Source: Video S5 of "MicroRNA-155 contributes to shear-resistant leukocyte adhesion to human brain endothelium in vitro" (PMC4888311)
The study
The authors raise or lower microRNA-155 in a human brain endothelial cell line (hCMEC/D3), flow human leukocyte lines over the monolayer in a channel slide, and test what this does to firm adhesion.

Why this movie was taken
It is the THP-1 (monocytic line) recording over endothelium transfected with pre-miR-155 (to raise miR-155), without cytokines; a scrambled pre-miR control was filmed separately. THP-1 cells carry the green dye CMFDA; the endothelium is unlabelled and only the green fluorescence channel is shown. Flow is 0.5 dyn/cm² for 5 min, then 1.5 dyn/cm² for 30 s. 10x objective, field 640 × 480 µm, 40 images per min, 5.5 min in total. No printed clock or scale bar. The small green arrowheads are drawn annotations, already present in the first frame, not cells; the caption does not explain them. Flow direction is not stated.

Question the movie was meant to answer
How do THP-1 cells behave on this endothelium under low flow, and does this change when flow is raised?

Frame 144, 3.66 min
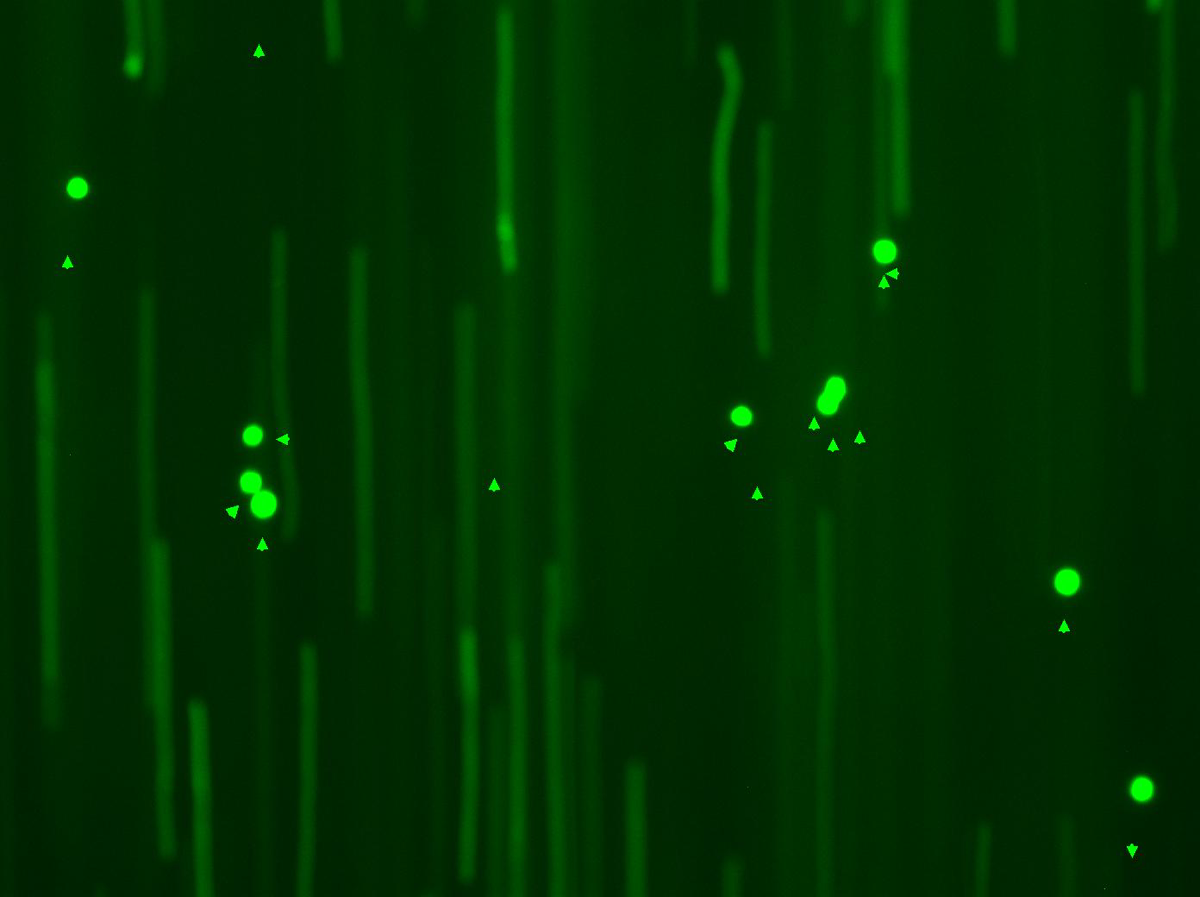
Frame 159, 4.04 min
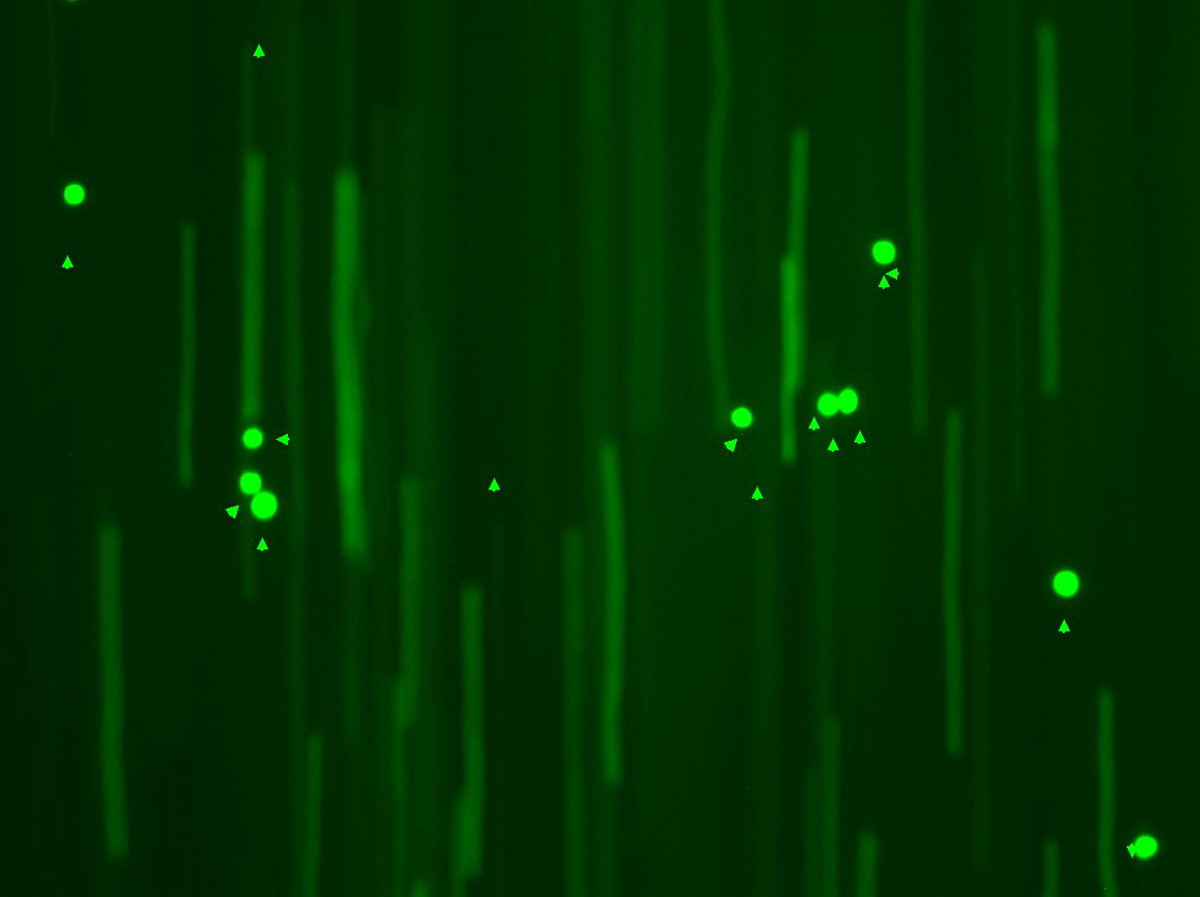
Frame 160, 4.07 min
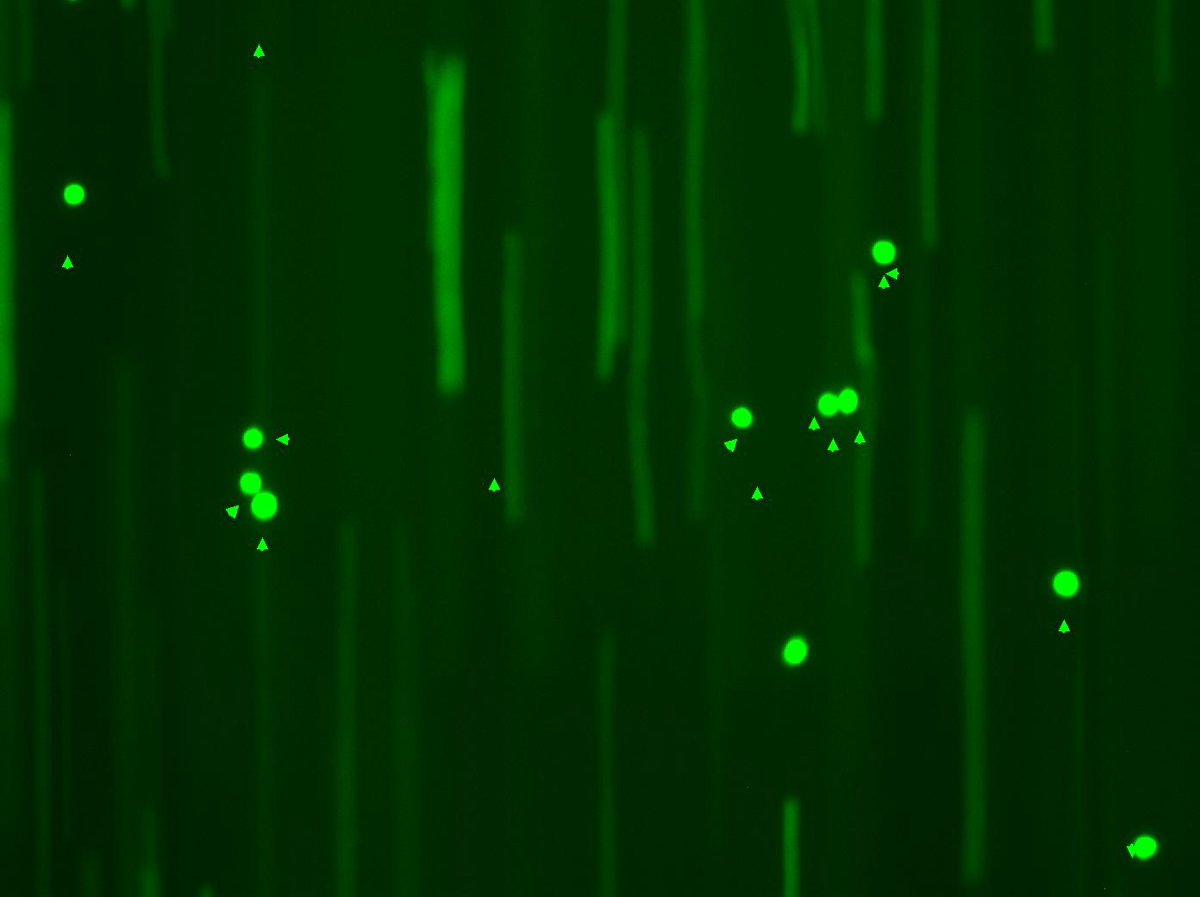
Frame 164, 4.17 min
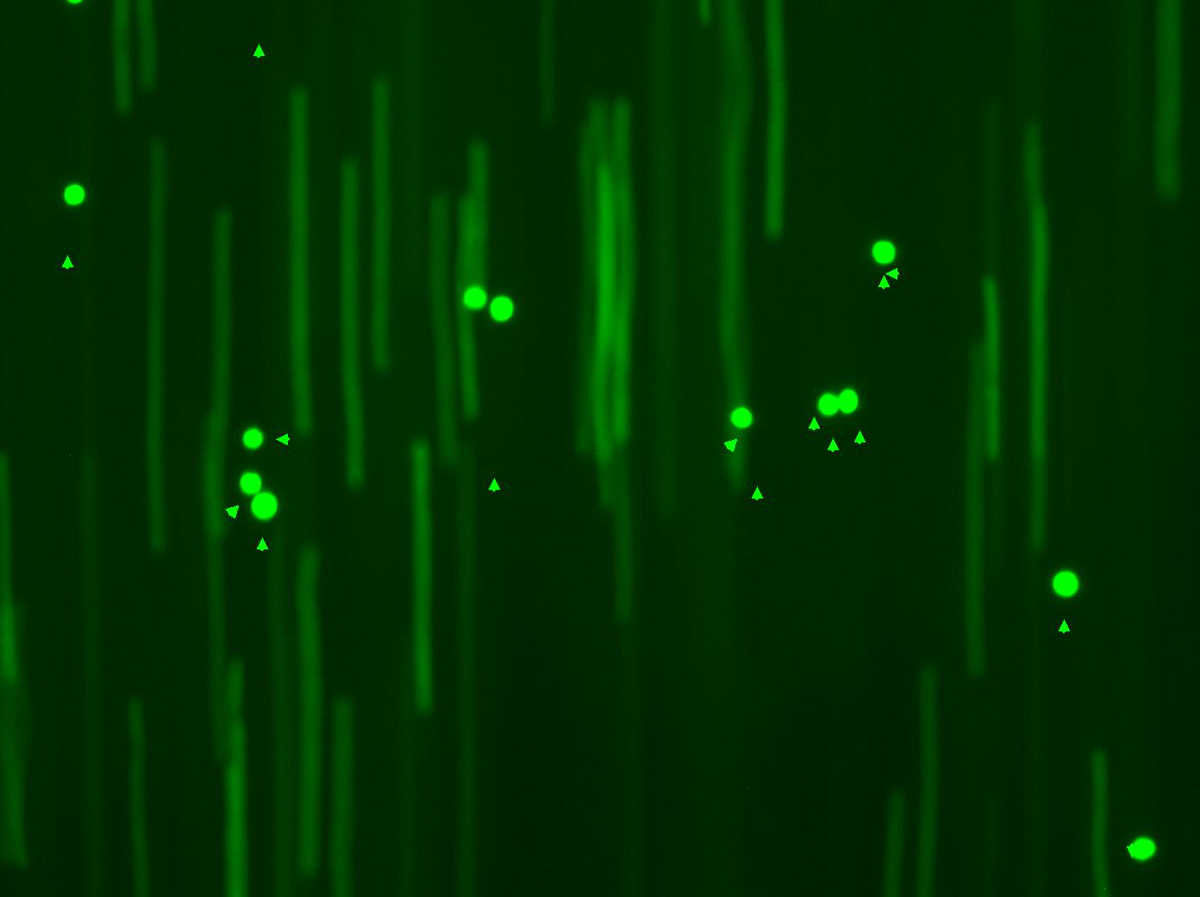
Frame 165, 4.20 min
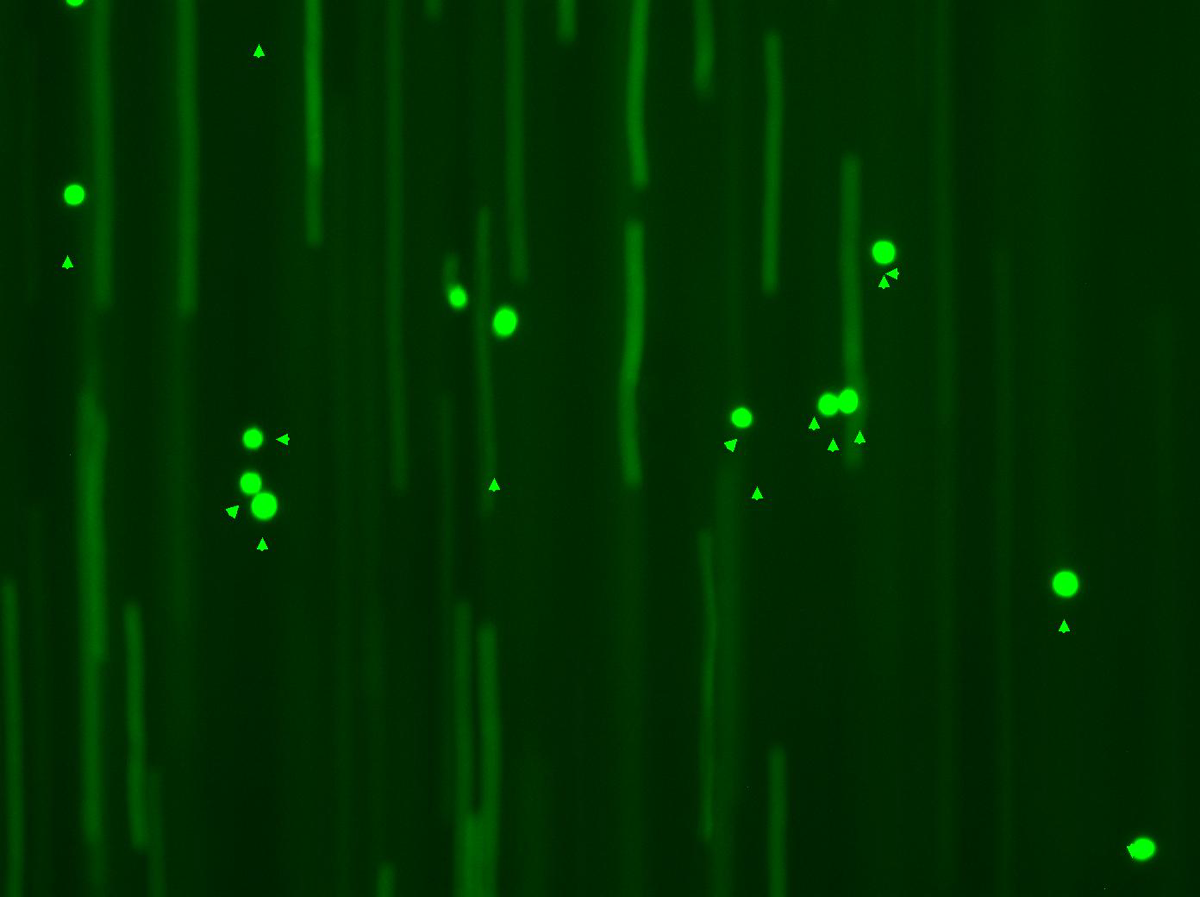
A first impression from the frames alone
The endothelium recaptures THP-1 cells at spots that earlier cells had vacated. Seen: near the upstream-edge arrowhead, a cell is held from about 3.45 to 3.91 min and lost. Another stops there by 4.30 min, becomes a pair and is lost by 5.01 min, and a third cell is there at 5.32 and still there at 5.50 min. Upstream of the first captured cell, the cell held from 4.30 min leaves after 4.86 min, and at 5.50 min a newcomer brakes within roughly a cell diameter of that spot. The notes describe these events singly and do not link them. Inference: reuse of an empty site cannot be explained by a neighbour obstructing flow, so it favours a locally adhesive endothelial cell or junction. A more speculative option is that the departing cell left membrane tethers or integrin-bearing remnants. A lane with more near-wall cells, or chance, could also do it.

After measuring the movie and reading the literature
One patch under flow catches monocytes repeatedly
In one flow movie, a small place at the upstream edge of the picture slowed or caught THP-1 cells three more times after earlier cells had let go, more often than local cell traffic predicts, but whether the endothelium there is stickier was not tested and something just outside the picture could be the cause.

What could not be tested comes first. This field has no stain or phase image, the main site touches the frame edge, and the second site rests on the last image. So why cells stop there is not shown.

What is seen is real. At the upstream edge, near the lone arrowhead, five THP-1 cells are each held for three or more frames: 136-138, 146-158, 167-196 with a partner at 173-194, and 205 to the end. The place is empty in 139-145, 159-165 and 197-204. Three of the five therefore reused a place that an earlier multi-frame cell had left. The first reader merged two cells into one. Cells do not sit still; they creep down a shared path before being lost, and the last has only reached the head of it.

A busy lane does not explain this: fast streaks there are half as common as the field mean. Reuse within 12 px is 5 of 58 stops against 0.57 expected from streak flux (p=0.0025). With a stricter rule that the surrounding 60 px be empty, it is 4 against 0.57 (p=0.0025), or 0.98 by permutation (p=0.015). With multi-frame stops only, it is 2 against 0.22 (p=0.02), but permutation gives p=0.07. Without this site nothing remains (1 against 0.28, p=0.26). The evidence is one site.

At the second place a newcomer stops 2.7 px from where a cell had been, in one image only; that is unremarkable at a cell-diameter radius.

Video S12 has a mid-field look-alike, but its excess is not significant under the strict rule (p 0.07-0.38). S4 shows no consistent excess, S9 has too few stops, and in S8 repeats occur only beside a resident cell. S8 shows that a neighbour can stop cells repeatedly, and 7 of 10 edge stops in the main movie lie in one lane, so a neighbour or obstacle just outside the frame is a serious rival. The first reader's view that obstruction cannot explain reuse is too strong.

Four of five cells were lost here against five of 18 elsewhere (p=0.056): suggestive of weak holding, no more. No dye residue was found, though this dye would miss thin membrane.

A locally adhesive patch is my best reading, about 50%. The source paper, read in full with both figures, has no such analysis. Hotspots tied to uneven ICAM-1 are known for neutrophils, as are later cells settling near earlier ones. What is left is repeated catch-and-release at one site in one movie.

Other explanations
1) A resident cell, clump or obstacle just above the frame that captures or sheds cells into this line (about 30%). For: first positions 7-17 px from the edge at x 259-261; 7 of 10 edge stops in this lane; in Video S8 a resident cell yields four repeat stops beside itself. Against: the shared slow path continues tens of px into the field; the S12 look-alike is mid-field.

2) A lane with more near-wall cells. Against: fast streaks at x=255 are half the mean, so about 5%. A narrow stream of slow rollers would look like rival 1 and is not excluded.

3) Chance (about 10% for site 1; site 2 alone fits chance at 12-25 px). Against for site 1: p=0.0025 to 0.025 in most tests. For: p=0.07 in one strict setting, and the site was picked after viewing.

4) Tethers, remnants or priming left by the earlier cell (about 5%, not separable from a fixed patch). Residue: 0 before and 0 after at site 2, -1 to +2 grey levels at site 1, against +207 for a cell. CMFDA is cytosolic, so thin membrane would be missed.

5) Artefact: arrowheads are static and small; the pump disturbance is confined to frames 210-211, after the site-1 reuse, and its one-frame stops were excluded.

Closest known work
Nearest, opened as passages: PMC9827561. Neutrophils under flow on TNF-treated endothelium use hotspots set by uneven ICAM-1, shown by nearest-neighbour tests against random points; adhesion follows ICAM-1-expressing cells in mosaic monolayers. In unmodified HUVEC, adherence with respect to VCAM-1 was random. Same: preferred endothelial places. Differs: neutrophils, cytokine, transmigration, scale of about one endothelial cell (50 µm).

PMC10407253, opened as passages: a second neutrophil wave settles near the first; JNK1-MARCKSL1 filopodia. Differs: first cells transmigrated and did not detach.

PMC5372244, opened for detachment, site and hotspot words: sister hCMEC/D3 study; only reference-list hits.

PMC8437435 and PMC3656870: abstracts only, not opened.

What is left as new: repeated catch-and-release of THP-1 at one place within two minutes on cytokine-free brain endothelium, seen at one site in one movie.

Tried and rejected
Detection returned no output once and was rerun. The first linker split rolling cells into false repeats, so downstream steps were allowed. Lane flux rejected as the cause at site 1. Fluorescent residue not found. Site 2 rejected as independent proof. S8 repeats rejected as reuse. The 173 arrival was dropped as clean reuse after the 60 px rule. 'Holds poorly' was demoted to a suggestion and S12 from repeat to look-alike.

